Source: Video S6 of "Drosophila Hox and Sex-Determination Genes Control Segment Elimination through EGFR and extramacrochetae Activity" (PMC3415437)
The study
The authors ask how Hox and sex-determination genes shape the posterior abdomen of Drosophila differently in males and females. They film living pupae and follow two epidermal cell types: histoblasts (small, diploid precursors of the adult abdominal epidermis) and larval epidermal cells (large, polytenic).

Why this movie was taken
The pupal abdomen is curved, so its posterior segments are hard to view. The authors used a homozygous Abd-B Fab7-1 male, in which abdominal segment A6 takes on A7 identity, to see cell behaviour there better. Green is zcl22-GFP, marking cell membranes; red is Hh-RFP (a hedgehog reporter), marking posterior compartments of segments. Single view, posterior at the top, with the genitalia at the top. Confocal maximum-intensity projections, one every 10 min, from about 36 to 50 h after puparium formation. No scale is given.

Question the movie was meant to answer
How do the epidermal cells and posterior compartments of the posterior abdominal segments behave over this period, and do their shapes, positions or extents change?

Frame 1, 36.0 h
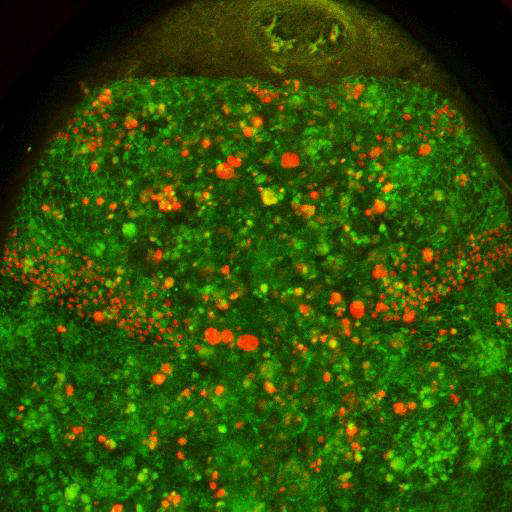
The male fly is replacing its larval abdominal skin with adult epidermis. Small diploid histoblasts divide and spread from lateral nests, while the large polytenic larval cells ahead of them are normally extruded and engulfed by haemocytes. Each segment's posterior compartment expresses hedgehog, so Hh-RFP makes it a landmark for segment shape, and zcl22-GFP outlines the cells. In wild-type males, Abd-B together with the male sex-determination pathway suppresses A7, which leaves no adult segment. In this Fab7-1 homozygote A6 takes on A7 identity, so the movie tests how a more visible segment with that fate behaves.

At 36 h replacement is well advanced but incomplete at the dorsal midline. Fine GFP-outlined epithelium, with tightly packed, small Hh-RFP-positive histoblasts, forms an oblique posterior-compartment band on each flank. The two bands have not met. Between them lie a few much larger Hh-RFP bodies, probably nuclei of surviving larval posterior-compartment cells. Smaller Hh-RFP clusters flank the epithelium nearer the genitalia, probably a more posterior compartment; I cannot assign segment numbers from this frame alone. The scattered round bodies, some carrying both signals, are probably larval-cell debris, partly inside haemocytes. A broad territory still separates the main bands from the genitalia, and its fate is what to follow.

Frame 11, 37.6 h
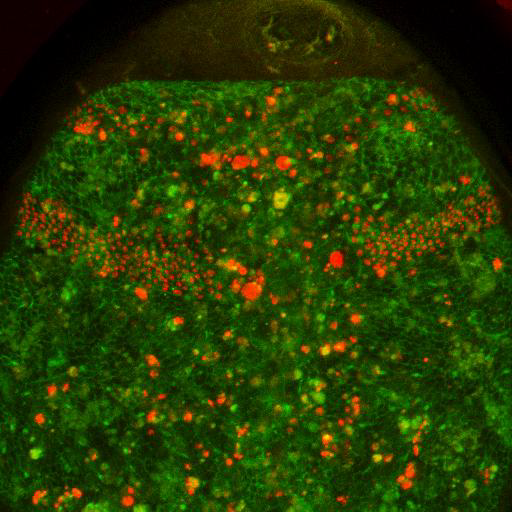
The posterior epidermis is shortening along the body axis while the histoblast sheets keep closing toward the dorsal midline. Both Hh-RFP bands move toward the genitalia and their medial tips draw closer together, yet the genital border barely shifts, so whole-animal drift is unlikely. The large Hh-RFP nuclei near that border also hold their level. The tissue being lost is therefore mostly the territory between the two posterior compartments, probably the anterior compartment of the A7-like segment, though segment numbers remain tentative.

The surviving larval cells of the main band travel with it, which suggests that they are still linked to the sheet. Of the large nuclei beside the left tip, two remain by about 37 h. By 37.6 h one is intact and a cluster of smaller Hh-RFP bodies sits beside it, probably remains of a dying larval cell. Removal of larval cells could free space and help pull the segment posteriorly, but these frames cannot separate that from active histoblast movement.

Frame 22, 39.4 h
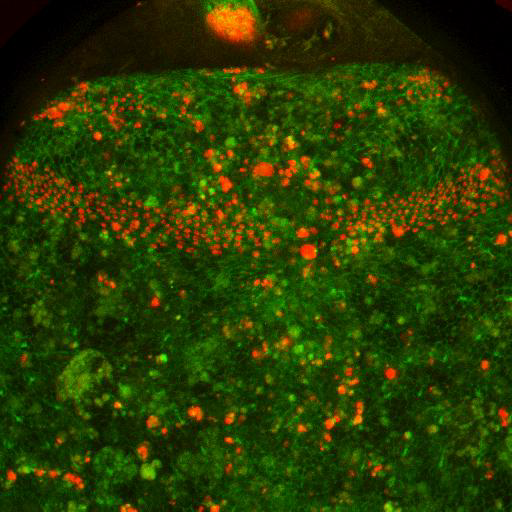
The histoblast sheets are closing the dorsal gap as the last large larval cells between them disappear. The two Hh-RFP bands have extended toward each other and are now separated by a narrow gap holding scattered nuclei, so the posterior compartment is almost a continuous arc. The large nucleus beside the right tip was intact at 38.3 h, shrank by 38.6 h and left only small bodies by 38.7 h, a speed that fits apoptotic fragmentation. Nearer the genitalia, one of two large nuclei gives way to a fragment cluster between 39.1 and 39.4 h. The left band's large nucleus survives, carried toward the midline.

The bands again move posteriorly, more than the genital border does, so the A7-like territory keeps shortening. Tissue farther anterior moves with them, so the segments in front may be pulled along or expanding. The Hh-RFP mass brightening beyond the border since 38.6 h is probably terminalia entering the imaged volume rather than new hedgehog expression.

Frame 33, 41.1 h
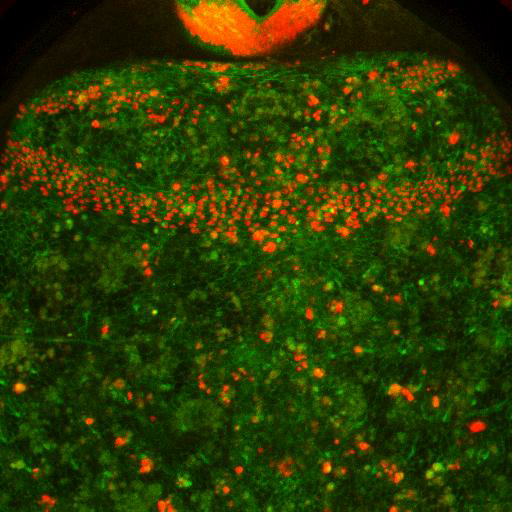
The histoblast sheets have met across the dorsal midline, joining the two posterior-compartment bands into one arc. Small Hh-RFP nuclei still left a central gap at 40.2 h, filled it by about 40.5–40.8 h and now run from flank to flank. They are looser at the midline than laterally, as if cells there have spread to cover vacated space. The seam is not yet tidy: from about 40.3 h a loose, roughly triangular patch of small Hh-RFP bodies projects from the arc toward the genitalia along the midline. It could be Hh-positive histoblasts out of place, debris from the larval cells just lost, or both.

Closure coincides with loss of the last obvious large larval nuclei. The one nearer the genitalia shrinks between 39.7 and 40.2 h and is then lost among small bodies. The midline nucleus elongates until about 40.3 h, perhaps squeezed between the sheets, then shrinks; a small body on the arc's anterior edge may be its remnant.

The arc keeps moving posteriorly as its flanks flow toward the midline. The genital border shifts the same way until about 40.3 h, then turns and begins to advance anteriorly, close to the time of closure. The A7-like territory shortens only slightly. The terminalia now show two joined Hh-RFP lobes, consistent with their moving or turning into the imaged volume.

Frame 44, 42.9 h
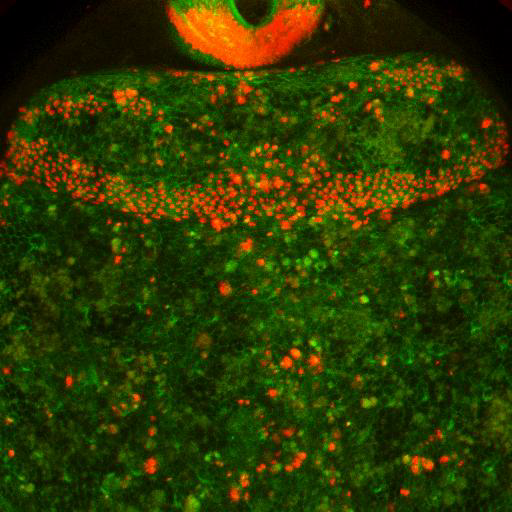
The A7-like territory is shortening again, now from both ends. The middle of the main Hh-RFP arc and, even more, its right flank move posteriorly, while much of the left flank shifts little, so the posterior compartment evens out asymmetrically. Meanwhile the terminalia advance anteriorly and the genital border bows in beneath them, so simple drift of the animal cannot explain the narrowing. Whether the terminalia push or are drawn in is unresolved.

The newly fused midline is also consolidating. Its Hh-RFP nuclei, loose at 41.1 h, are now packed more closely, approaching the density of the flanks, with a better-defined anterior edge. Convergence of histoblasts, continued division or both could do this; I see no resolvable mitoses. The posterior edge at the midline stays ragged, with loose Hh-RFP nuclei still projecting toward the genitalia. The more posterior Hh-RFP clusters on each flank remain separate.

The suspected larval remnant now lies slightly anterior to the arc, which has moved away from it, suggesting that it is no longer held in the epithelium. Other large Hh-RFP bodies shift independently of the sheet, consistent with debris carried by haemocytes.

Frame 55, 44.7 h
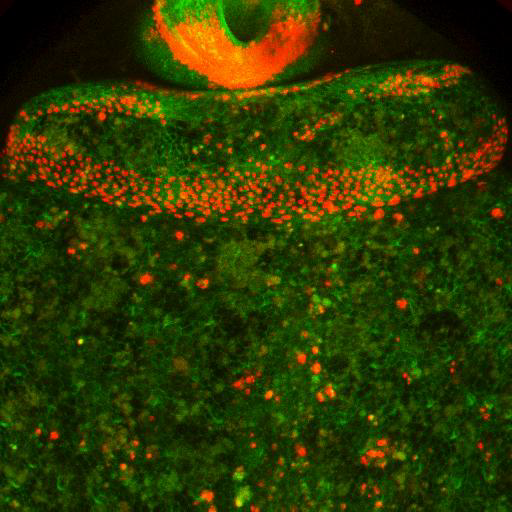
The A7-like territory keeps shortening, mostly from its posterior side, while the main posterior compartment begins to widen into it. The terminalia advance anteriorly, faster after about 43.7 h, and the genital border bows in ahead of them. The arc's anterior edge holds its level, but its posterior edge edges toward the genitalia, so the Hh-RFP band grows by roughly a tenth to a fifth on most of both flanks. The Hh-negative tissue between must contract, lose cells or fold under the terminalia; part of the narrowing could be foreshortening in the projection.

The more posterior Hh-RFP clusters flatten into strips along this border. A thin line of Hh-RFP nuclei, patchy at 42.9 h, now runs along the rim between them; it may be the same compartment compressed or tilted edge-on, or a separate edge of the epithelium. The large bodies near the border at the midline are gone, consistent with debris clearance.

The fusion site of the main posterior compartment tidies up. Many of the nuclei that strayed toward the genitalia are drawn into the band or lost, leaving a more even posterior edge, though a few, including an oblique row to the right, remain outside it. Such sorting would fit a segment boundary being restored, though no boundary marker tests this.

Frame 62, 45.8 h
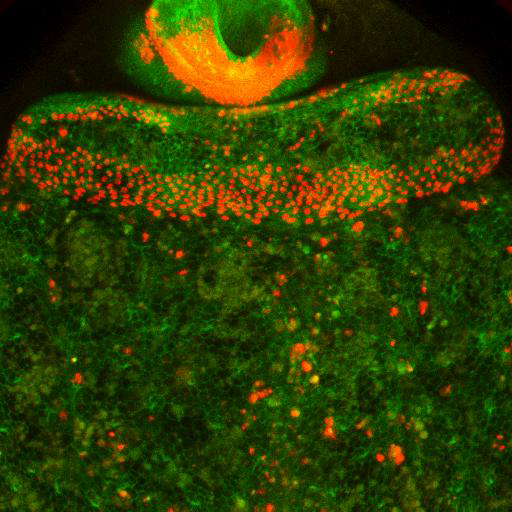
The A7-like territory keeps shortening, mainly from its posterior side. At the dorsal midline the genital border advances anteriorly fairly steadily with the terminalia. The flanks now take part too: the rim there and the more posterior Hh-RFP strips shift anteriorly, though less than the midline.

The main posterior compartment continues to spread into the space on the left flank. Its anterior edge stays put while its posterior edge moves toward the genitalia, and its Hh-RFP nuclei sit slightly farther apart than at 44.7 h, so cell spreading probably contributes. Nuclei on both flanks also drift toward the midline, so the sheet is converging as well.

Small zcl22-GFP-outlined cells fill parts of the A7-like territory, and no obvious large larval nuclei remain in it, so loss of larval cells alone cannot explain the continuing narrowing. Histoblast constriction, extrusion or folding beneath the terminalia remain possible, with tilt adding some foreshortening; I cannot resolve individual cells leaving.

An Hh-RFP cluster within the territory disperses into smaller bodies by about 45.0 h, consistent with debris being broken up or carried by haemocytes.

On the left the posterior strip ends anterior to the rim nuclei, so the rim may be a separate or folded part of the epithelium.

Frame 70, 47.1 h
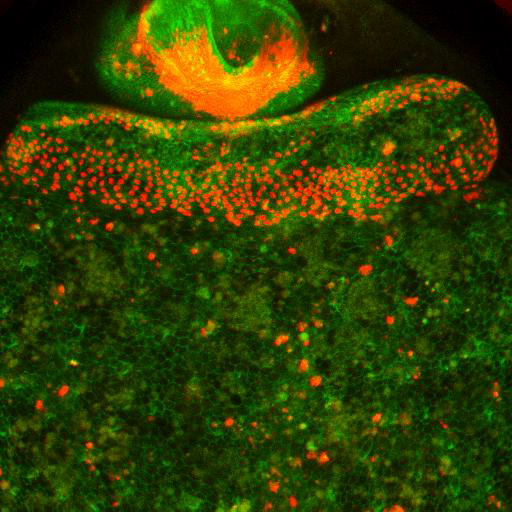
The A7-like territory keeps narrowing as the genital rim advances and the main posterior compartment expands to meet it. At the midline most of the change comes from the terminalia and rim shifting anteriorly, and the gap loses about a quarter to a third of its length. On the left flank the arc itself widens visibly: its anterior edge stays level while its posterior edge advances, and its Hh-RFP nuclei are more widely spaced than at 45.8 h. The posterior-compartment cells are therefore probably spreading or being stretched into the space; Hh-negative cells switching on hedgehog at the edge could add to it, but I cannot trace such a switch.

The rim and strips on the flanks follow by less, bringing the posterior strips closer to the arc. Both posterior compartments persist, so the loss falls on the Hh-negative tissue between them, by contraction, cell loss or folding under the terminalia; tilt may exaggerate it. The advancing rim is now nearly level with the medial end of the left strip, so continuity between them looks plausible, though unproven. Small Hh-RFP nuclei, including an oblique row, still lie posterior to the arc near the midline.

A large body carrying both signals appears in the right part of the territory by 46.8 h, too abruptly for growth in place. It and the shifting bodies inside the terminalia are probably debris-laden haemocytes.

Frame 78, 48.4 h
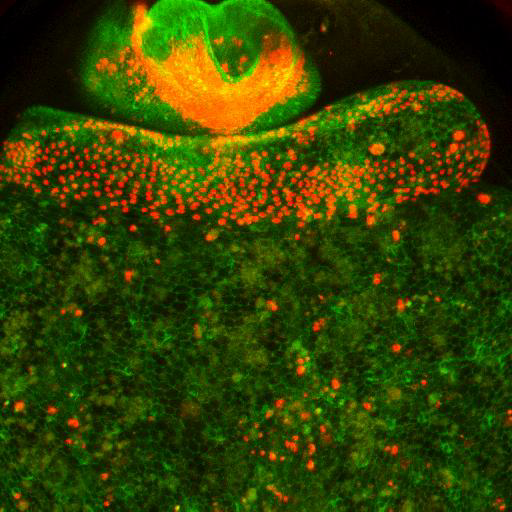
The A7-like territory is close to eliminated at the dorsal midline, and on the left flank posterior-compartment cells now occupy most of its former place. The terminalia and genital rim keep advancing steadily while the main arc's anterior edge holds its level, so only a thin Hh-negative remnant survives, clearest just left of the midline. To its right, Hh-RFP nuclei almost reach the rim, and on the left flank the widened arc nearly meets the posterior strip. The right flank keeps a broader pocket, but the arc has begun to widen into it too, by roughly a quarter since 47.1 h.

The nuclei thin out as the flanks widen: their spacing grows on both sides, most on the right, whereas the midline stays about as crowded as before. That pattern fits posterior-compartment cells flattening or being stretched along the body axis, and argues against dividing cells supplying most of the new width. The shrinkage itself is still concentrated in the Hh-negative cells. Because the rim appears as a narrow edge against the terminalia, folding or inward movement there seems plausible, but cell extrusion is not excluded. Hh-RFP now runs almost unbroken along the rim, strengthening the case that the posterior strips are one compartment.

The large two-signal body in the right pocket has stayed with the surrounding tissue since 47.1 h and could be a resting haemocyte or debris beneath the epithelium.

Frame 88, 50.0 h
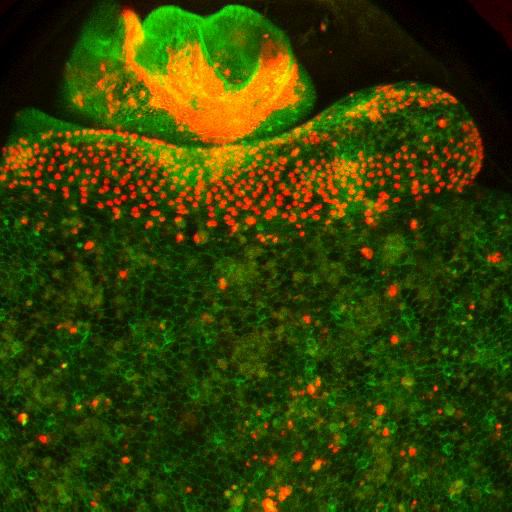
The posterior epidermis is ending its remodelling with the A7-like territory essentially gone at the dorsal midline. The thin Hh-negative remnant left of the midline fills between about 48.9 and 49.7 h with crowded, weakly Hh-RFP-positive cells and dense zcl22-GFP. Hh-RFP now runs from arc to rim as an anterior-pointing wedge. Packed membranes there suggest constriction or inward folding where the terminalia converge, though overlapping layers in the projection could add to this. Hh-negative cells that have newly started hedgehog expression would give the same weak signal. On the left flank, arc nuclei also reach the rim, which carries an even row of Hh-RFP nuclei.

Shortening is slowing: the rim advances at about half its earlier rate, and the arc's nuclei still shift slightly toward it, so the two close from both sides. On the right flank the arc widens by about another quarter and its nuclei space out further, so the Hh-negative pocket there shrinks but persists; elimination is incomplete. I see no cells leaving, so extrusion remains untested.

The large two-signal body shrinks and disappears from that pocket by about 49.7 h, as expected of a mobile haemocyte or of debris being cleared.

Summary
Diploid histoblasts replace the polytenic larval epidermis, and Hox and sex-determination inputs decide how much segment remains. At 36 h, two lateral Hh-RFP histoblast bands flank a gap holding large, probably larval, nuclei. From 36 to about 40 h the bands move posteriorly and converge while those nuclei fragment or vanish. The sheets join at the dorsal midline by about 40.5–40.8 h.

The zcl22-GFP epithelium between this posterior compartment and the genital border, probably the A7-like anterior compartment, shortens first because the arc moves posteriorly. From about 40.3 h the genital rim also advances anteriorly, faster after 43.7 h. After about 44 h the arc's anterior edge holds its level, but its posterior edge spreads toward the genitalia. By 50 h the Hh-RFP band on the flanks is at least one and a half times as wide as at 42.9 h, with its nuclei thinned out by roughly a quarter to two fifths. The Hh-negative territory is nearly gone at the midline by 48.4 h and replaced there by crowded, partly Hh-RFP-positive tissue by 50 h, but a pocket remains on the right flank. Constriction, infolding and cell extrusion could each remove these cells; the movie does not separate them.

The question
The movie answers clearly at tissue level, but only partly overall. The separated posterior-compartment bands fuse into one arc, which evens out, then widens posteriorly until it lies beside the more posterior Hh-RFP strips as the Hh-negative tissue between them shrinks. The posterior compartments therefore converge and persist, and the main one expands, while the anterior territory between them is mostly lost. The frames at 36.0, 39.4 and 44.7 h show closure and shortening; those at 45.8, 47.1, 48.4 and 50.0 h show the widening and the near-contact at the midline and left flank. In Fab7-1 flies A6 is known to become a copy of A7 (PMC6110506), so the arc is probably A5p and the lost territory A6, but nothing in the frames labels segments. The authors' films of wild-type males show a similar outcome one segment farther back: the genital border advances and A6p comes to lie against it, whereas in an emc mutant male a gap remains. Elimination here thus resembles normal A7 loss. Those captions report histoblast delamination in A7; this film does not resolve it. True cell loss and the forces involved are unresolved, projection tilt may exaggerate the narrowing, and one mutant male without a matched control cannot show that Fab7-1 or sex causes this.

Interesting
1. Shortening seems to have two overlapping phases: the arc moves posteriorly until about 44 h, and the genital rim turns from posterior to anterior movement at about 40.3 h, close to midline closure. Closure forces may give way to traction from, or pushing by, the terminalia. I am fairly sure of the sequence, unsure of the cause. Laser cuts at the rim or arc, before and after closure, would test it.

2. The posterior compartment takes over space as its neighbour is lost. Nuclei on its flanks are about a fifth to a third farther apart at 50.0 h than at 42.9 h, while midline spacing is unchanged. Cells enlarging, flattening or being stretched would explain most of this; in wild-type males the authors cite de novo engrailed expression in former A7 anterior cells, so recruitment could add to it. Widening is convincing, its mechanism less so, because tilt changes. Segmenting membranes in three dimensions, with a lineage label on Hh-positive cells, would test it.

3. The left flank loses its Hh-negative territory before the right, and the terminalia lie left of the midline. Contact or rotation of the terminalia may bias elimination, but mounting tilt could explain this; confidence is low. Filming several males, including ones with blocked or reversed genital rotation, would test it.

